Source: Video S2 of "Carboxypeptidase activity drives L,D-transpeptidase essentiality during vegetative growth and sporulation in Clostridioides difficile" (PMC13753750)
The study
The authors delete or deplete cell-wall enzymes in the gut bacterium C. difficile (strain R20291) and examine growth, shape, wall composition and sporulation. L,D-transpeptidases (LDTs) make one type of peptide crosslink (3-3) in the peptidoglycan wall; penicillin-binding proteins make the other (4-3).

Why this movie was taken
It belongs to a set of four time-lapse movies comparing wild type with mutants during active growth. This one shows the LDT depletion strain (∆ldt1-4 Ptet::ldt5): four of the five LDT genes are deleted and the fifth is under a promoter that needs the inducer anhydrotetracycline. No inducer is mentioned for the filming medium. Overnight cultures were diluted 1:100 into TY medium, grown for 1 h, then placed on a sealed anaerobic TY pad with 1% agarose at 37°C. Single-panel phase contrast, with no fluorescent marker. Images were taken about every 5 min; the printed clock (h:min:s) runs from 0:00:00 to 5:52:39. Scale bar 10 µm.

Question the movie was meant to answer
How do cells of this strain grow, and what happens to their shape and integrity over about 6 h?

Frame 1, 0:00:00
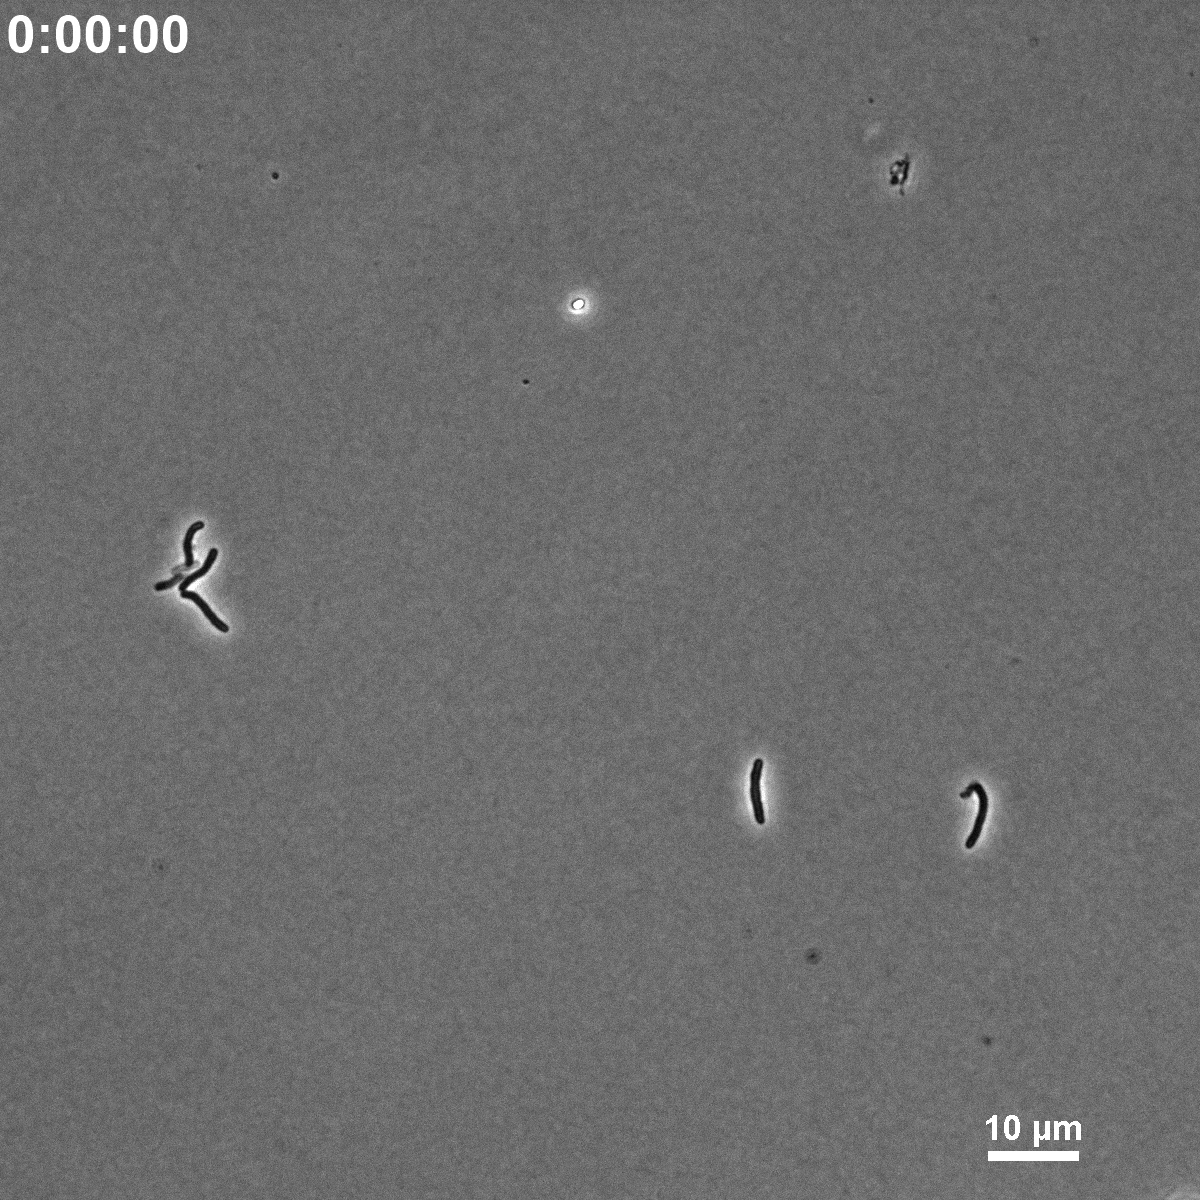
These *C. difficile* rods are each held in shape by a peptidoglycan wall that carries turgor, and to elongate and divide they must keep cutting it open and crosslinking new strands into it. Penicillin-binding proteins make the 4-3 crosslinks and LDTs the 3-3 crosslinks; in *C. difficile*, unusually, 3-3 links are known to predominate [PMC11986978]. This strain lacks four LDTs and makes the fifth only with inducer, so with none mentioned for the pad, growth should dilute any remaining Ldt5 and older 3-3-linked wall. The movie tests whether 4-3 crosslinking alone can sustain a rod under turgor.

At the start most cells are still intact: their cytoplasm is uniformly phase-dark, meaning dense and retained, and the isolated rod is about 7 µm long and a little under 1 µm wide, with smooth sides. Damage is already present, though. The short hook at one end of the neighbouring cell is paler and narrower than the rod it touches, so it is probably a separate sister that has lost part of its contents. In the small cluster, a short cell is dark only at its outer end, and a pale stretch beside it could be a cell that has emptied. The rods there are curved or meet at angles, possibly as unseparated sisters, whereas wild-type rods in the companion movie start straight or gently bowed. The lone phase-bright body is probably a spore carried over from the overnight culture, and the ragged clump could be lysed remains. One frame cannot show whether any cell is growing.

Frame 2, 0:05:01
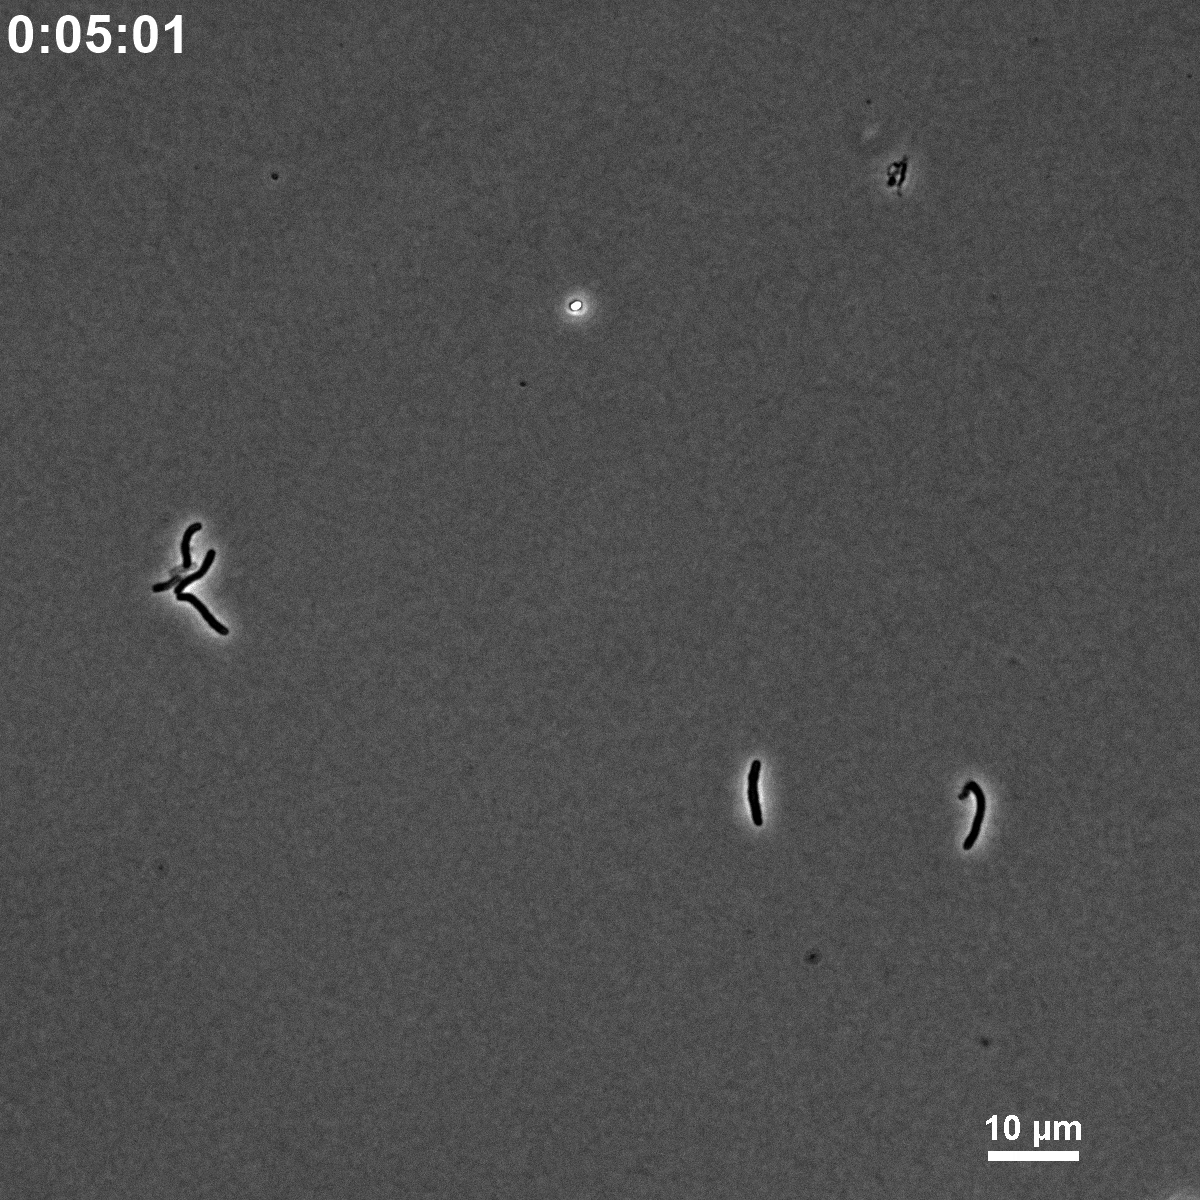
The rods keep their envelopes intact over these five minutes, and some are probably elongating already. The lower rod of the cluster gains about 0.4 µm from 6.4 µm, and the bent rod near the isolated cell gains about 0.2 µm tip to tip. A rod doubling every 40 to 60 min would add 0.4-0.6 µm, so these gains fit live wall insertion but lie near the limit of one interval. The isolated rod, still about 7 µm, and the short upper rod of the cluster gain 0.1 µm or less, so not every dark cell is growing.

The clustered cells hold their bends, which suggests curvature built into the wall, although contact with the agarose could also hold a cell in place. The paler stub at the bent rod's end swings slightly inward while the rod keeps its curve, which fits two cells rather than one hooked cell. The pale stretch in the cluster stays pale, as expected if contents were lost before filming began, and the probable spore remains phase-bright, so it shows no sign of germinating. The cells look darker only because the whole image dimmed, so this does not indicate denser cytoplasm.

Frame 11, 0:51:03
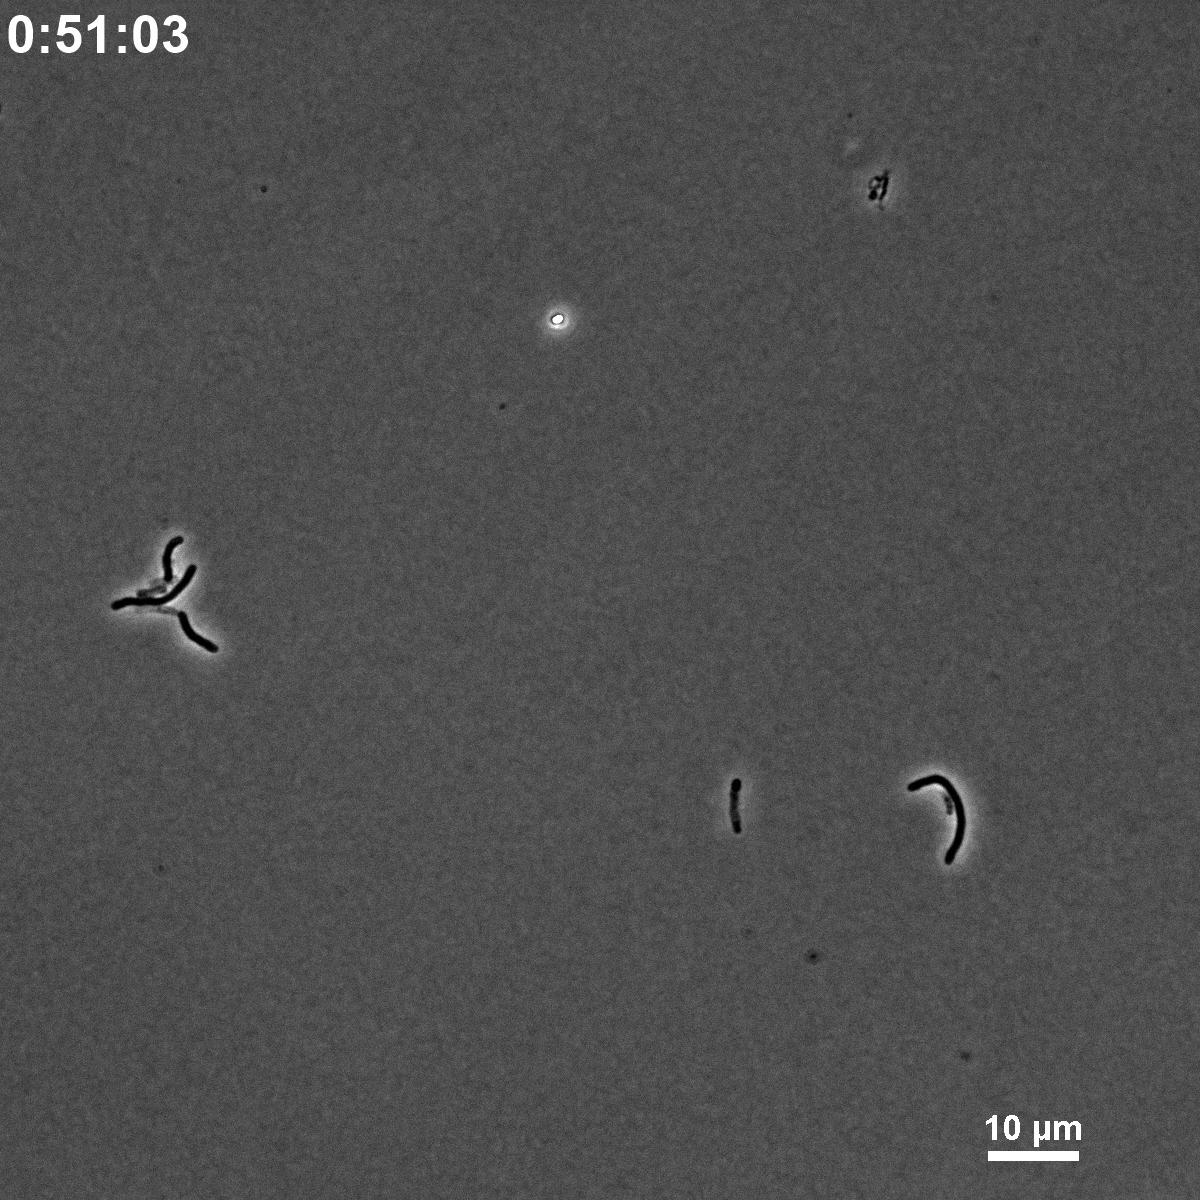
Some cells are elongating and dividing while others lose their contents, so wall insertion continues but the wall does not reliably hold turgor. The isolated rod failed between 0:20 and 0:25: it paled through its middle and shortened from about 7 to 5.5 µm, as expected when a stretched wall loses pressure and recoils. It kept a rod-shaped shell rather than bursting apart, which suggests a local breach.

The lower rod of the cluster shows both processes in one lineage. It lengthens from 6.4 to about 11 µm by 0:41, a doubling time near 50 min, and a cleft then marks a division at its middle. Its inner daughter empties between 0:46 and 0:51, while the outer daughter, about 6 µm long, stays dark. A finished septum therefore sealed off the survivor. The short, partly pale neighbour loses its remaining dark end by about 0:30, and the cluster's curved rod grows to about 11 µm.

The bent rod meanwhile reaches about 14 µm and opens into a broad arc, pulling clear of the stub, which lies inside the curve as a separate pale remnant by 0:25. Weak crosslinking as Ldt5 runs down is a likely cause of these deaths, but wall-cutting hydrolases could also open cells near new septa.

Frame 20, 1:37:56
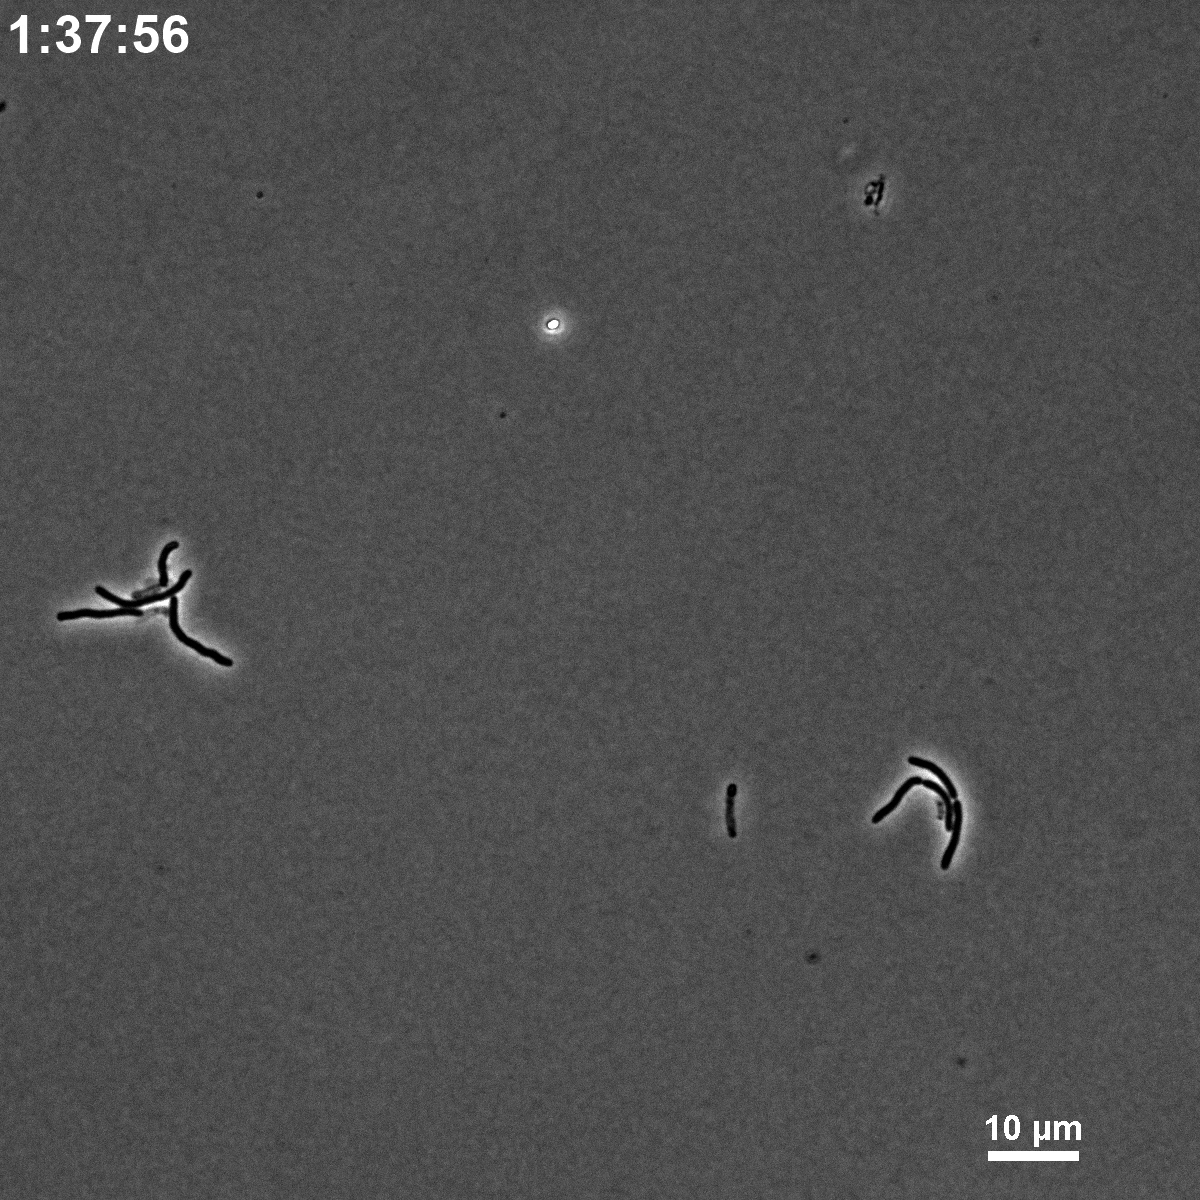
The surviving cells are growing fast and dividing, so wall synthesis can sustain elongation and septation even with LDT activity presumably falling. The arched cell kinks near its middle and separates by 1:01; its two daughters each show a further cleft by 1:37, and the family's combined length roughly doubles from about 14-15 to 30 µm. The long curved rod in the cluster splits by about 1:11, and its daughters slide past each other as they lengthen, together exceeding 20 µm. The surviving daughter of the lower rod grows from about 6.5 to 11 µm. These gains give doubling times of 45-60 min.

No further cell visibly lyses, which weakens my simple link between early deaths and steadily failing crosslinks. Transfer stress may have killed the weakest cells, while 4-3 links, older wall or residual Ldt5 supports the rest. Bends persist and some sides look slightly wavy, so insertion may be uneven, although width holds just under 1 µm. The short upper rod stays dark but barely grows, and the emptied isolated rod remains about 5.5 µm, consistent with death.

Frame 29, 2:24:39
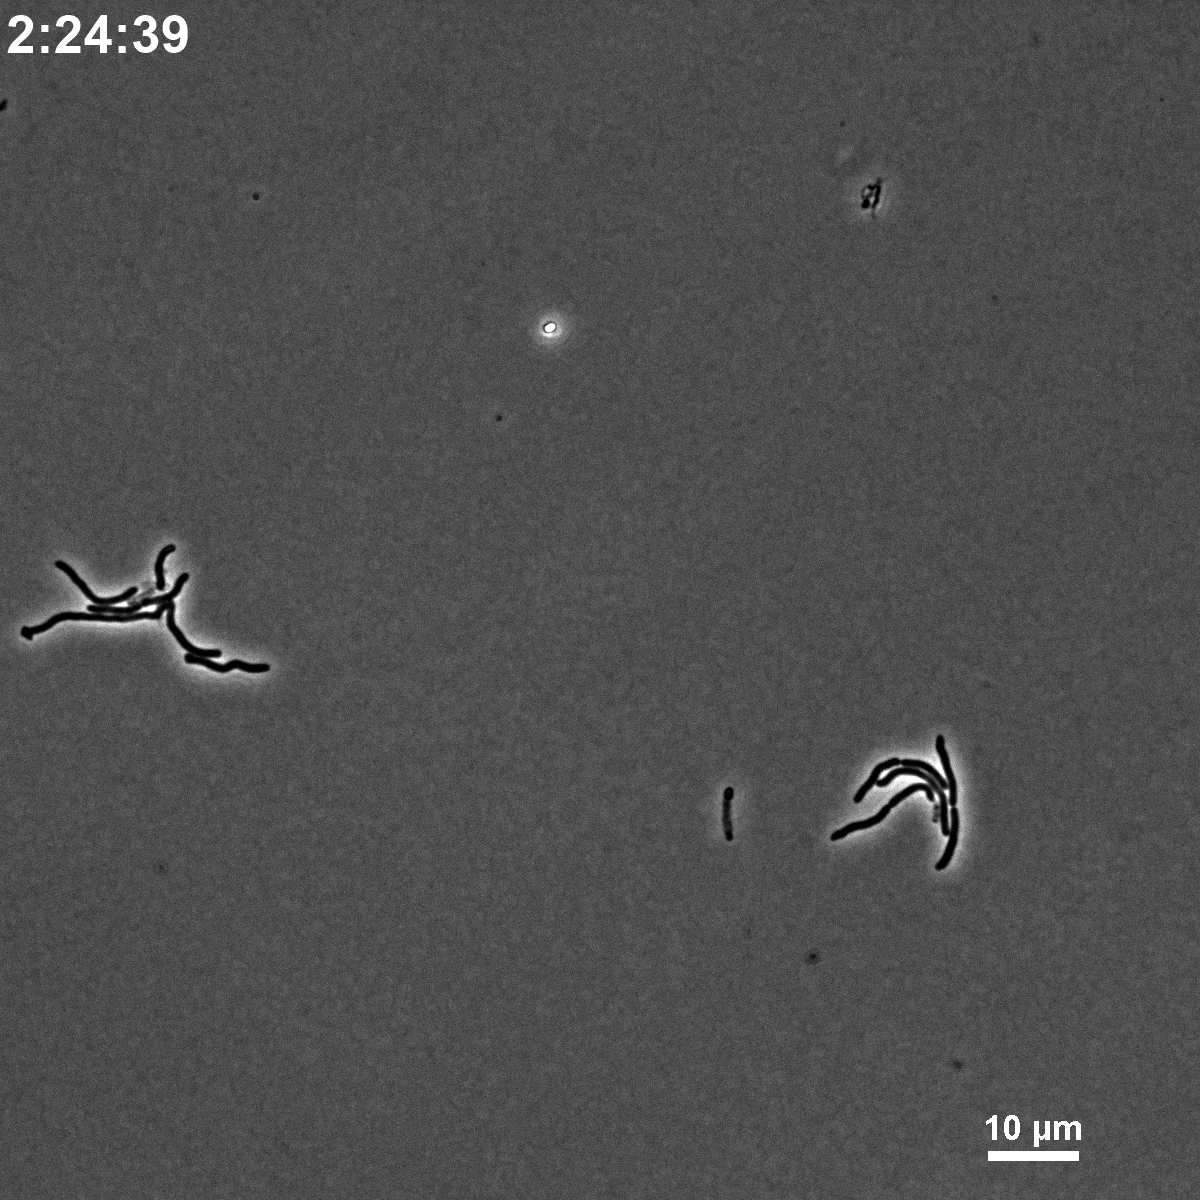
The survivors keep up balanced growth: each growing lineage elongates, completes septa and divides again, so the wall machinery is still meeting demand almost two and a half hours in. The lower rod of the cluster shows a division cleft near its middle by 1:48, and by 2:10 its daughters overlap as they grow past each other, together reaching about 18 µm from 11 µm. The arched family goes from roughly 30 to 57 µm, as new poles slide alongside their sisters. Doubling time stays near 50-60 min, with no new lysis.

Shape is less well controlled than integrity. The daughters are wavy or kinked while holding a width near 1 µm, which suggests uneven insertion along the sidewall, though crowding and adhesion to sisters could also bend them. The outermost pole of the cluster's longest cell now carries a dark knob that juts out to one side. It has enlarged steadily since about 1:53, so local yielding of the wall is likelier than a tilted tip. The short upper rod still has not grown, so retained contents do not guarantee viability.

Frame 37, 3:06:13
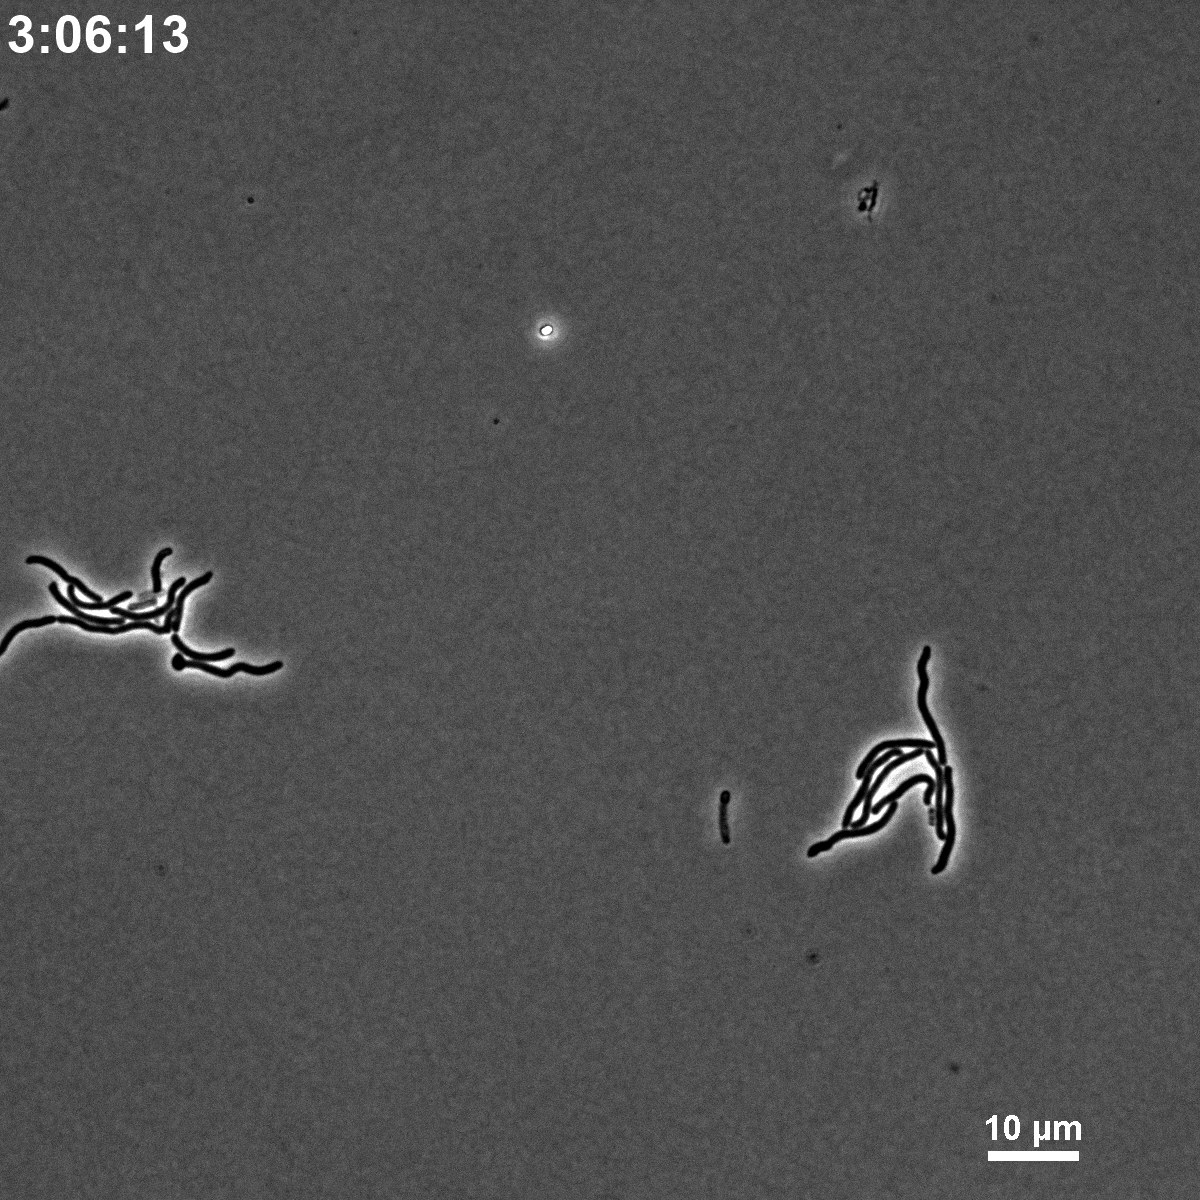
The survivors still expand and divide their walls quickly, but local shape control looks weaker. The outward-pointing cell of the arched family lengthens from about 8 to 13.5 µm, close to the earlier 50-60 min doubling time, and the family's lower arm separates near its middle by about 2:46, its daughters then overlapping. I see no new lysis, so the wall still holds turgor.

The outward-pointing cell turns from nearly straight to wavy over most of its free length. Crowding by sisters explains this poorly, so uneven sidewall insertion is more likely, although buckling against agarose drag remains possible. In the cluster, a daughter of the lower rod now has a round, dark swelling nearly twice the rod's width at its inner pole, the one made by that rod's last division. It is clear by 2:46 and still enlarging. New septal wall with too few crosslinks may be yielding there, though a tilted tip could look similar. The earlier knob has left the field, so its fate is unknown. The short upper rod remains arrested.

